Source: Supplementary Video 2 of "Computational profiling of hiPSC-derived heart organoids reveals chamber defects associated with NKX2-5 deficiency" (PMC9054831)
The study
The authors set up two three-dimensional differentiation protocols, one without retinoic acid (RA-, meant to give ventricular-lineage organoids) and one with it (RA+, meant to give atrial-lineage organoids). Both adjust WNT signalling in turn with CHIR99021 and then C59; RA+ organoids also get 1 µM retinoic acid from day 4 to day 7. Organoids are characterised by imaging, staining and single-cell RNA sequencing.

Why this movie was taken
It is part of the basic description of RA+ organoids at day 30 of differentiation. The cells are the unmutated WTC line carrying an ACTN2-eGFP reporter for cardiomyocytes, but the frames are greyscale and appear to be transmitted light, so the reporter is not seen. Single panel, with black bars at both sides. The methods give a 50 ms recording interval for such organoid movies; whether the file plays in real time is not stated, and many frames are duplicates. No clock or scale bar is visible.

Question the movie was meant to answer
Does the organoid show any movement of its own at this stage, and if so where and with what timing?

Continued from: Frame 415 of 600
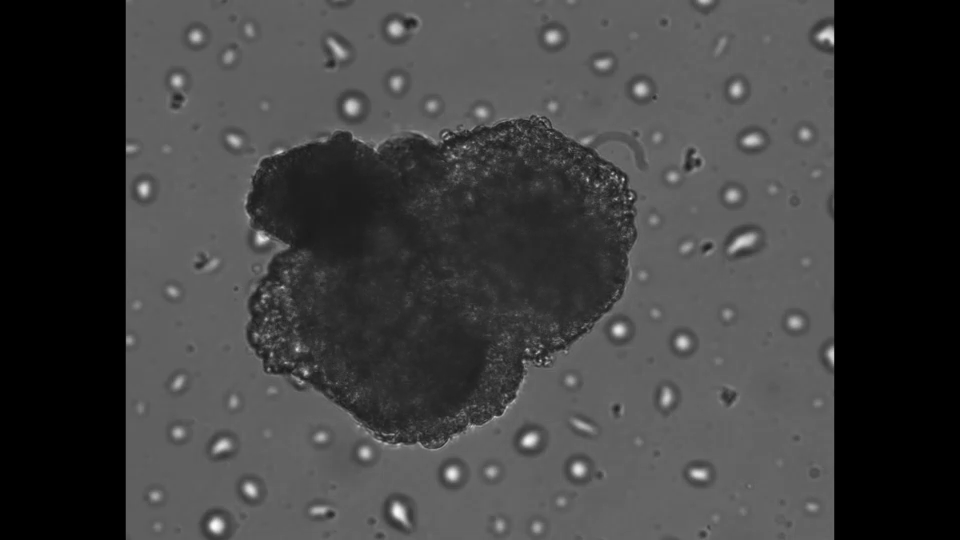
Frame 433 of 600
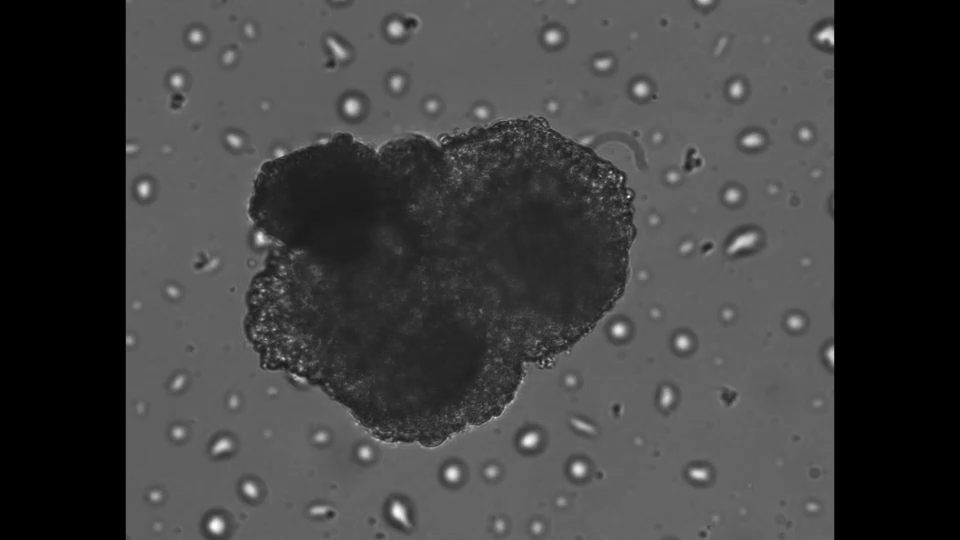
The organoid goes through most of the relaxation of its third beat. By frame 433 the lower lobe's grainy margin has lifted and spread outward until nearly 80% of its shift is undone, its upper shoulder has risen into the cleft, and the dense lobe's outer edge has come fully back inward. The free cells stay put. The return proceeds in steady steps, each much smaller than those of the stroke, and so lacks its abruptness. Calcium reuptake and cross-bridge detachment, with elastic recoil slowed by viscous tissue, would probably produce this course.

The small bud between the dense and large lobes also becomes more sharply outlined, and grain near the central junction clears, reversing the dimming during the stroke. Tissue therefore probably moves in depth or thins as it relaxes, though a focus shift alone cannot separate the two. A third return in the same regions, with the dense lobe again finishing first, favours repeated activation of coupled cardiomyocytes; which lobe pulls is still unknown.

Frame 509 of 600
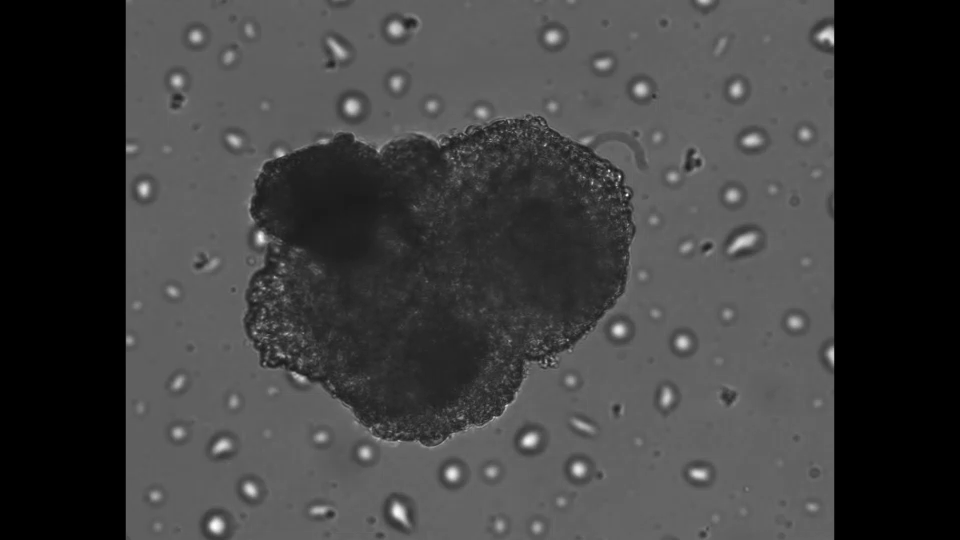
The organoid finishes relaxing from its third beat and returns to rest. Between frame 433 and about frame 450 the dense lobe's edge overshoots slightly and begins to settle, the lower lobe's margin lifts a little further and the large lobe's far margin slides back. After that only a slow creep remains, mainly in the lower lobe, and the tissue is nearly still by frame 509. The dark core of the large lobe again looks more confined, so tissue probably settles in depth too.

The lower lobe reaches nine tenths of its recovery roughly 110 to 120 frames after the stroke began, much as in the second beat, while the dense lobe needs only about 65. Relaxation therefore keeps both its timing and its regional order. That suggests consistent calcium removal in the cardiomyocytes and an unchanged elastic and viscous load from beat to beat. The quiet phase is probably diastole, with pacemaking cells depolarising toward threshold, though no electrical signal is seen. If pacing stays near 184 frames, the fourth stroke should begin around frames 547 to 552, a test of regularity.

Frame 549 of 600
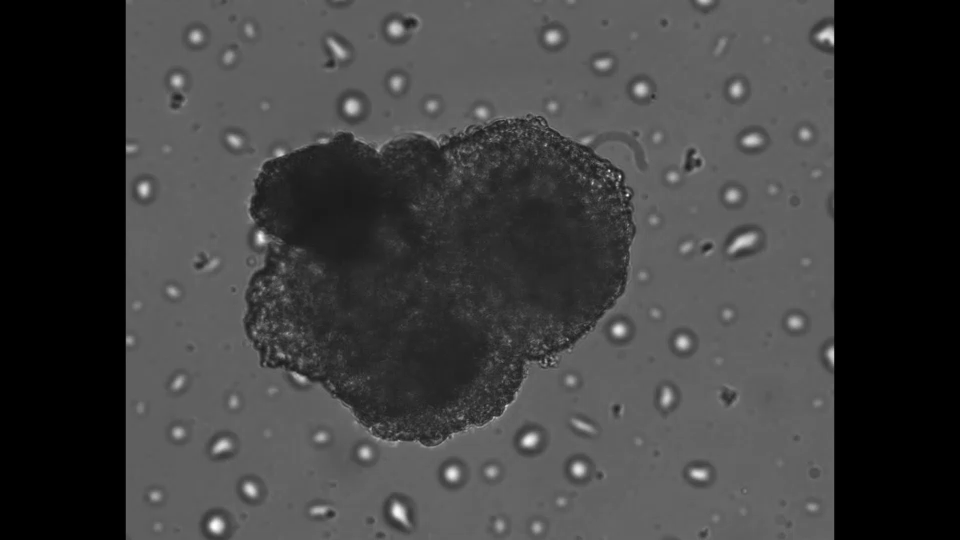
The organoid rests until about frame 546, and its fourth stroke is just beginning by frame 549. The softer grain of the lower lobe in this last image comes with real displacement: the lower lobe has moved down by a few percent of its usual excursion, and the small bud between the dense and large lobes has made about a sixth of its own, while the free cells stay put. The dense lobe's edge has also begun to move up and outward. Several regions are therefore already in motion in the first recorded image of the beat, with the bud furthest along, as in the earlier strokes.

No lobe twitches alone during the preceding rest, which argues against a second, independent pacemaker strong enough to move the tissue, though a very brief or weak contraction could be missed. In pacemaker-like cells made from human stem cells, HCN channels carry a funny current and the rate follows the slope of the slow depolarisation between beats (PMC8245366). Similar processes probably set this pause, but they cannot be seen here.

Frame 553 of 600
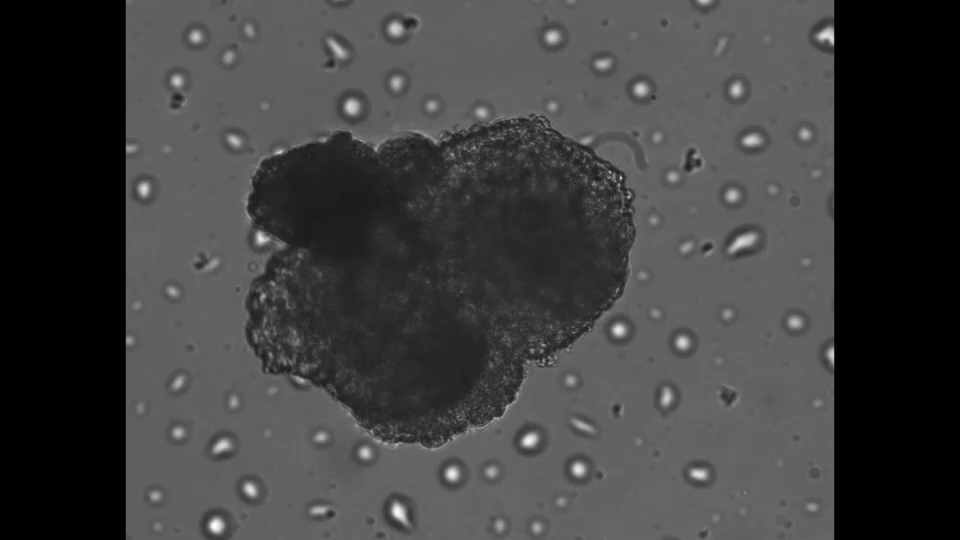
The organoid's fourth stroke is well under way. By frame 553 the lower lobe has made about 40% of its excursion: its grain is streaked along its direction of travel, its upper shoulder has drawn inward and its lower margin has slipped down. The dense lobe's edge has moved outward, opening the cleft between them, and the bottom edge sits slightly lower, while the free cells stay put. The small bud between the dense and large lobes has already made about 90% of its movement, so it again runs ahead of the lower lobe.

The third and fourth strokes pass their midpoints about 183 frames apart, against 184 for the previous interval. Such steadiness supports one dominant pacemaker region whose cells reach threshold after a constant diastolic delay. The stroke is again faster than the return, as expected if rapid calcium release drives shortening. Several lobes move within one recorded image, consistent with gap-junction coupling. The bud's lead may mean that excitation reaches it early, but a small, lightly loaded bud would also finish first.

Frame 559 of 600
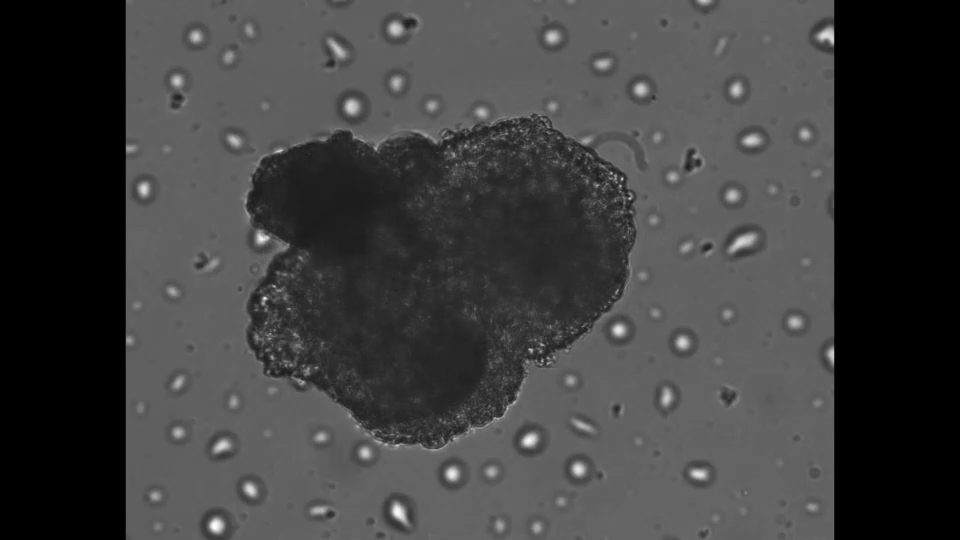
The organoid is about three quarters through its fourth stroke in the lower lobe and is entering the slower phase. By frame 559 the lower lobe's streaked grain has sharpened into distinct points, its lower margin sits further down and its outer side slightly in. The dense lobe's edge has moved further outward, and the bud between the dense and large lobes has already stopped. The free cells stay put.

The pale patch near the central junction also fades again, as in the earlier strokes. Such repeatable dimming suggests that shortening cardiomyocytes thicken the tissue or shift it in depth, which modestly supports reading the stroke as contraction.

Rapid calcium release and sarcomere shortening probably drive this stroke across coupled cells. The order, bud first and lower lobe last, has now been the same in three beats. It could trace the path of excitation from near the bud, or only the time each region needs to move against its load. Frames 553 and 556 carry the same image, so lags this short cannot yield a conduction speed.

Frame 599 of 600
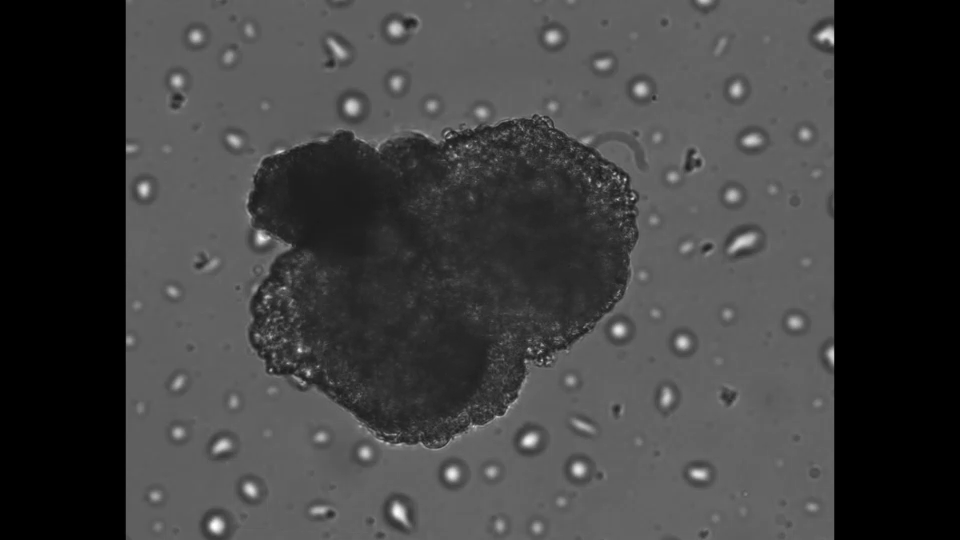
The organoid completes its fourth stroke, peaks near frame 577 to 583 and is relaxing as the movie ends. From frame 559 to about frame 571 the lower lobe moves further down and inward through the last quarter of its excursion, and the large lobe's far margin slides slightly down and outward. Active tension then probably balances elastic load for a short time. The lower lobe turns back at about frame 590, roughly 43 frames after the stroke began, and by frame 599 it has recovered about a fifth of its shift. The dense lobe's edge is also on its way back. The onset delay matches the earlier beats.

The movie thus shows spontaneous, regular, multi-lobed beating, probably paced by one dominant region exciting coupled cardiomyocytes, with the bud and dense lobe completing each movement before the lower lobe. Without a calcium or voltage signal, contraction polarity and the source of force remain inferred. Without a reliable time base, beat rate and contraction length cannot test atrial identity.

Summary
This RA+ organoid at day 30 is a multi-lobed tissue that beats on its own. Probably one pacemaker region depolarises spontaneously and excites coupled cardiomyocytes, whose calcium rise shortens the sarcomeres and drags attached tissue. A fast stroke is already under way at frame 1, and others are first visible at frames 181, 367 and 547–552. In each, the lower lobe slides down and inward by about 3% of the organoid's width, the dense lobe's edge shifts outward and the cleft between them opens. The stroke slows to a maximum about 30 frames after it begins, and the return starts after about 40 frames without a long plateau. The lower lobe is halfway back about 60 frames after the stroke begins and nine tenths back after 100 to 120, while the dense lobe takes about 65 and overshoots slightly. A quiet phase follows, probably diastole. The fourth return is about a fifth done when the movie ends. The stroke is read as contraction because its largest step is about twice that of the return or more, and because the tissue spends much of the cycle still in the other shape; no calcium or voltage signal confirms this.

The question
The organoid clearly moves by itself, because its lobes shift repeatedly while the surrounding free cells stay within a small fraction of that movement. Movement involves the lower, dense and large lobes, the small bud between the last two and the central junction, and is largest in the lower lobe. Midpoints of successive strokes lie about 183–184 frames apart in both full intervals, and the posture at frame 1 implies nearly the same for the first, so beating is regular. Frames 181–211, 367–397 and 549–577 show strokes; 37–67, 220–253 and 406–433 show returns; 115–175, 301–361 and 509–546 show rest. Each distinct image is held for six frames, so a cycle is about 31 images. If these are successive exposures at the 50 ms interval in the methods, that is about 1.5 s, or 39 beats per minute. The file does not confirm this: the companion RA- movie holds each image for three frames, so this recording may have been slower. The bud finishes each stroke first and the lower lobe lags by about half an image, but this does not show where excitation or force begins.

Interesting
First, the outline grows by about 1% during the stroke instead of shrinking, because the dense lobe, the bottom edge and the lower lobe's outer corner move outward. Contractile muscle may be unevenly distributed or shorten along the viewing axis, with some lobes pushed passively. The motion is clear, the cause uncertain; ACTN2-eGFP imaging with displacement mapping, then cutting lobes apart, would test it.

Second, grain near the central junction dims and softens in every stroke and clears in every return that is seen. Tissue may thicken or move in depth, so outlines would underestimate contraction. Confidence is moderate, as focus also contributes; fast volumetric imaging would test this.

Third, the bud and dense lobe lead the lower lobe in all three strokes seen from the start, and the dense lobe also finishes relaxing first. This may mark the path of excitation or only a lighter load. The order is secure at this sampling, the mechanism unknown; voltage and calcium imaging at higher speed, with blebbistatin to remove contraction, would separate these and show the pacemaker site.

Fourth, the companion RA- movie repeats its beat about every 20 images, against about 31 here. Atrial-like engineered tissue from other work beats faster than its control (PMC6294072), so this RA+ example does not show that trend unless the two recordings differ in frame interval. One movie of each kind cannot decide it.

